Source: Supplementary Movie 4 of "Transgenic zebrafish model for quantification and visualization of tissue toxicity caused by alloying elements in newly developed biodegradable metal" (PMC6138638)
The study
The authors expose zebrafish embryos, from 6 hours post fertilization (hpf), to chloride salts of five alloying elements (Mg, Zn, Ca, Y, Al), and examine blood vessels, heart, liver and nervous system in transgenic reporter lines. Cultured heart, liver and endothelial cells are tested in parallel.

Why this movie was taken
It is the treated member of a pair for aluminium at 72 hpf; an untreated control at the same age is in a separate movie. The embryo is Tg(cmlc2:EGFP), in which the cardiac myosin light chain 2 promoter drives EGFP, so cardiac tissue is green. It was treated with 25 µM AlCl3. Single panel, green fluorescence on a dark background, 320 by 240 pixels, 86 frames. The frame interval, playback speed, scale and exact microscope are not stated, and no clock or scale bar is visible in the frames supplied.

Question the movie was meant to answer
What do the shape and beating of the heart look like in an embryo of this age exposed to this concentration of aluminium?

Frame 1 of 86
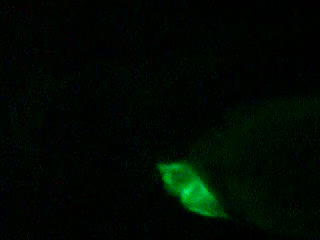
The system is the two-chambered heart of a 72 hpf zebrafish embryo, a muscular pump seen through EGFP made in its cardiomyocytes. Blood normally passes from the sinus venosus into the thin-walled atrium, through the atrioventricular canal to the thicker ventricle, then into the outflow tract. Pacemaker cells at the venous end start each beat; the impulse crosses the atrium, slows at the canal and spreads through the ventricle, so the chambers contract in turn. By this age looping has normally brought them largely side by side. The experiment asks whether 25 µM AlCl3, present from 6 hpf and so throughout heart formation, alters that shape or rhythm.

The myocardium has formed two chambers here, joined at a waist that probably marks the atrioventricular canal. One has a labelled wall around a dimmer interior, as expected of an open lumen; the other is brighter and tapers along the faintly glowing, probable yolk. That taper suggests the atrium narrowing to its inflow, with the ventricle toward the presumed head, but the brighter signal leaves this uncertain. The chambers lie nearly end to end, which could mean incomplete looping or simply the viewing angle. Beating cannot be judged from one frame, nor an aluminium effect without the control.

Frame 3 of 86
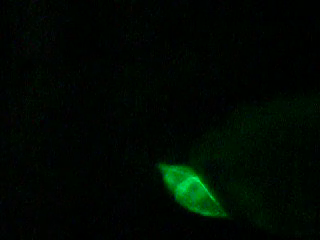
The heart is beating, and its two chambers are in opposite phases. The chamber toward the presumed head contracts and its dim lumen narrows, while the yolk-side chamber relaxes and widens, its interior dimming and its wall stretching into a thin, taut line beside the yolk. The bright band at the probable atrioventricular canal moves toward the shrinking chamber over both frame steps, while both outer ends of the heart stay nearly fixed, as if tethered at the inflow and outflow.

If the yolk-side chamber is the atrium, this is ventricular systole with atrial filling. The emptying ventricle would pull the canal toward itself and help draw venous blood in, though unlabelled blood is not visible. The atrium's earlier brightness, which made its identity doubtful, is then probably crowded cardiomyocytes in a contracted wall. Alternation alone does not prove which chamber is which, and rate and rhythm need more beats.

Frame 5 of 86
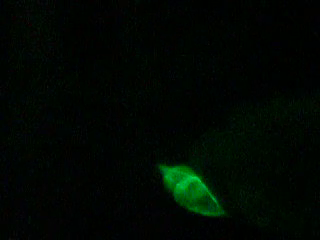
The heart is near the turning point of its cycle: the presumed ventricle is close to its shortest while the presumed atrium finishes filling and probably begins its next contraction. The ventricle has little visible lumen left, and the bright canal band is still edging toward it, but more slowly. Its myocytes are probably still holding tension or only starting to relax as calcium is pumped back into their stores.

The atrium darkens inside and its wall stands out as a clear rim, as expected of a distended, compliant chamber, although part of the darkening is a drop in brightness across the whole field, yolk included. In the latest frame its pointed venous end becomes blunter and draws in slightly. Blood pressing from inside should push that end outward, so the inward shift more probably marks the first shortening at the inflow, where pacemaker cells normally start each beat, while the lumen nearer the canal is still wide. With one cycle incomplete, neither rate nor regularity under aluminium can be judged.

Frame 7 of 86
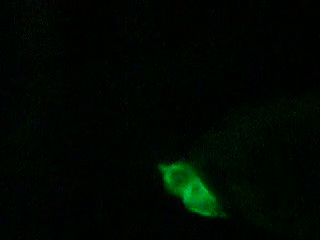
The presumed atrium now contracts as the presumed ventricle relaxes and fills, so the two chambers swap states. The atrial lumen closes first at the yolk-side, venous end, leaving a dark pocket beside the canal that then shrinks. This order fits an impulse that starts at the inflow and sweeps toward the canal, pushing blood ahead of it, and it strengthens the atrial identification, though overlapping walls in this projected view could mimic part of it. The atrial wall brightens as it shortens, as expected if its cardiomyocytes crowd together.

The ventricle rounds up over both steps and regains a clear lumen inside a labelled wall, while the canal shifts back toward the yolk. The inflow tip stays put as a thin strand, consistent with tethering there.

The heart has returned close to its starting arrangement and so completed about one beat. Six frames separate the two states, but the opening step appears to span more than one frame interval, so the true beat is probably longer than six frames. Contraction still alternates between the chambers under aluminium, but regularity needs more cycles and a rate needs the frame interval.

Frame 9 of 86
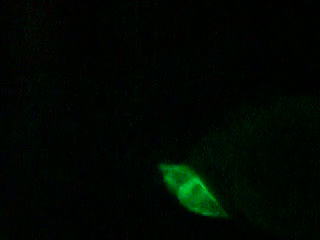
The heart begins its second visible beat: the presumed ventricle contracts again while the presumed atrium relaxes and refills. The ventricle loses its rounded profile, its wall flattening toward the fixed outflow tip and its lumen narrowing but not closing. As it shortens, it pulls the bright canal band toward itself over both steps.

The atrium lengthens behind the canal. The dark pocket beside the canal enlarges first, then the dimming spreads toward the venous end, where the thin strand opens into a broad taper. Movement of the canal away from the yolk probably stretches the relaxing atrium, while venous pressure refills it from the inflow; unlabelled blood leaves their shares unknown.

The canal moves less over these two steps than over the movie's first two. The opening step probably spans about two frame intervals, which would make that first emptying look abrupt, so the difference is no sign of a weaker or slower second beat. The repeated alternation shows that atrioventricular coordination persists under aluminium for a second beat.

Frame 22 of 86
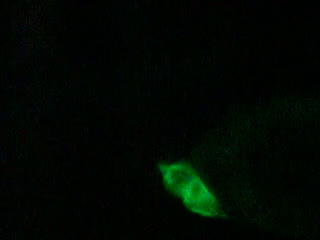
The heart keeps the same coordinated beat under aluminium, with the atrium contracting before the ventricle and no visible weakening or skipped contraction. The ventricle narrows within two to three frames of each atrial contraction, then keeps shortening toward its outflow for several more, drawing the canal along while the atrium lengthens and fills. The atrium next contracts from its venous end: that end draws in and rounds first, then the dark lumen beside the canal shrinks. The ventricle regains its rounded, open shape mainly during this contraction, so atrial emptying probably provides much of its filling. In the younger zebrafish heart tube, atrial systole likewise drives forward flow through the canal [PMC3751826].

Matching states recur seven to eight frames apart, about 7.6 on average, so pacing is steady over these beats. The chambers return to the same sizes and still lie nearly end to end. That argues against failing contraction over this stretch, but incomplete looping or a subtle aluminium effect needs the control to judge.

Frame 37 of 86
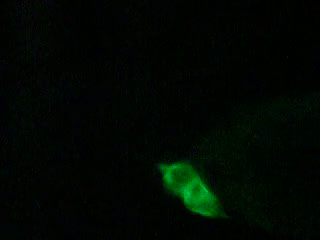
The heart is still cycling steadily under aluminium, with one ventricular contraction for each atrial contraction in the beats followed here, so conduction across the canal still works. The atrium draws in from its venous end, leaving a rounded lumen beside the canal that then shrinks, while the ventricle reopens and the canal shifts toward the yolk within one to two frames. Only once the atrium is nearly empty does the ventricle start to narrow. That order fits the slowing of the impulse at the canal, which gives the ventricle time to fill and is present in zebrafish by 48 hpf [PMC8371477]. The ventricle reaches its narrowest in about three frames and goes on shortening for two to three more while the atrium refills.

Nearly the same state recurs after 15 frames, two beats of about 7.5 frames. The ventricle reopens to a similar width each time and the atrium refills to a similar extent, so there is no sign of progressive dilation or weakening. Their nearly end-to-end arrangement persists, still unresolved between incomplete looping and viewing angle.

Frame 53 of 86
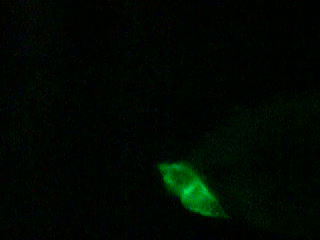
The heart keeps the same sequence and pace under aluminium, with one ventricular contraction following each atrial one in the beats followed here. The relaxed ventricle and nearly emptied atrium return to almost the same state 15 frames after the previous note, one frame before this one, again fitting two beats of about 7.5 frames. Pacemaking and conduction across the canal are therefore stable over this stretch.

The current frame catches the turn from ventricular filling to ejection. The ventricle is still wide and its lumen open, although its outline begins to flatten, and the canal sits at its limit toward the yolk. The atrium is compact and has lost most of its dark pocket, as expected at the end of its contraction.

In the beats before this, the ventricle narrows over about three frames and stays narrow for nearly half the cycle, still shortening slowly as the atrium refills. It reopens only as the atrium contracts, which again suggests that it fills largely by atrial pumping. Neither chamber enlarges or weakens from beat to beat, and their nearly end-to-end layout is unchanged.

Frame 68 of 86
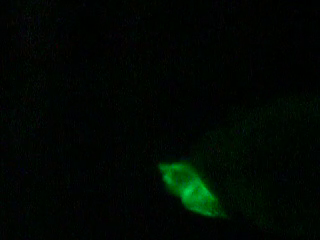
The heart has completed about two more beats under aluminium with the same order, one ventricular contraction after each atrial one. It now sits at the end of atrial contraction: the atrium's walls have crowded into a bright, compact body with no dark pocket, its venous end has drawn in to a faint strand, and the ventricle is rounded and open. This is nearly the same state as in the previous note, 15 frames earlier, so two beats still take about 15 frames and pace has not drifted.

The ventricle narrows over two to three frames, then shortens further while the atrium refills. The atrium empties over roughly two frames from its venous end, as the ventricle reopens, consistent with stable pacemaking and canal delay. Calcium cycling in the myocytes is therefore probably sufficient for repeated contraction, though subtler changes could be missed. Valve tissue and blood are unlabelled, so backflow cannot be excluded. Chamber sizes and the nearly end-to-end layout are unchanged.

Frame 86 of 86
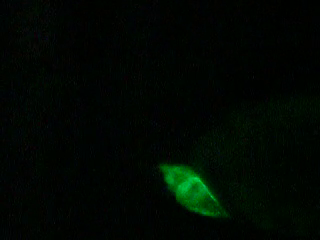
The heart ends the movie still beating in sequence under aluminium, now about halfway through atrial refilling, with the ventricle narrowed and still shortening. In this last full beat the ventricle shortens progressively while the atrium distends and its wall thins beside the yolk. The venous end then draws in, and within the next frame step the atrium contracts abruptly and the ventricle reopens, again suggesting atrial filling. The ventricle narrows over the following three frames; the canal moves toward it and the atrium lengthens behind, as expected if canal movement stretches the relaxing atrium.

The closing state nearly matches that eight frames earlier, so pace is unchanged within the sampling error. Across the beats followed, pacemaking, canal conduction and contraction persist at this dose, with no progressive dilation: the ventricle reopens to within about 5% of the same width in every beat. Absolute rate, output and backflow remain unknown, and whether the nearly end-to-end chambers reflect aluminium-impaired looping cannot be settled from this embryo alone.

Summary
The heart is a two-chambered pump in which muscle contraction passes from atrium to ventricle. EGFP from the cmlc2 promoter marks its cardiomyocytes. The likely atrium lies beside the yolk and the likely ventricle toward the presumed head.

In each beat the atrium contracts from its venous end, which draws in about one frame before the rest. The ventricle reopens almost at once (rounded at frames 22 and 52), and the canal jumps toward the yolk within one to two frames. The ventricle then narrows over about three frames and keeps shortening for two to three more, while the canal travels back and the atrium refills and its wall stretches thin (frames 5 and 73).

Eleven atrial contractions, near frames 6, 14, 21, 29, 36, 44, 52, 59, 67, 74 and 82, give ten intervals averaging about 7.6 frames. Pacing is regular within sampling, with no dropped beats, dilation or weakening. The opening step spans about two frame intervals, so the first beat only looks shorter and more abrupt. Real times are unavailable because the frame interval is unstated.

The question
The movie, set beside its control, answers this partly. At 72 hpf in 25 µM AlCl3, the heart has two distinct chambers joined at a waist, with lumens that open and close alternately. Contraction is regular and coordinated throughout, so arrest, sustained conduction block or progressive failure is not seen.

The pace resembles the control's. The untreated aluminium control beats every 7.5 frames and a second untreated embryo of the same age every 6.8, so if all were recorded at the same frame rate, this heart is not clearly slowed.

The shape differs. In both controls the chambers overlap compactly, as expected after looping; here they lie nearly end to end. If the movies share a scale, this heart is about 30% longer in projection than its control (length to width about 2.2 against 1.4), with a projected area only slightly larger. The yolk lies on the same side in all three, which makes viewing angle a weaker explanation, but roll of the body could still contribute. A stretched, incompletely looped heart is therefore the likelier reading, from one embryo per group. Output and backflow cannot be measured.

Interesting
First, the heart seems to lose compact looping while keeping its rhythm. Aluminium present from 6 hpf could disturb looping, or pericardial swelling could pull the inflow and outflow apart; cyclosporine A, for example, raises the distance between them together with pericardial oedema at 72 hpf [PMC8633111]. The pericardium is unlabelled, so these cannot be separated. Confidence is moderate that the shape differs and low on cause. Three-dimensional looping angles and pericardial area in many embryos, comparing exposure from 6 hpf with exposure after looping, would decide.

Second, the canal moves asymmetrically, jumping toward the yolk in one to two frames and returning over about five to six. Rapid atrial filling of the ventricle followed by prolonged ventricular shortening could explain this. Both controls also have a fast and a slow part to each cycle, so it need not be an aluminium effect. High-speed imaging with a calcium reporter would show whether contraction or relaxation sets the slow phase.

Third, the outer ends stay nearly fixed while the canal shuttles between them, so the chambers seem to trade volume. Ventricular shortening may therefore help stretch and refill the atrium. This is moderately likely; tracking labelled red cells with wall motion, or briefly stopping ventricular contraction, would separate suction from venous pressure.

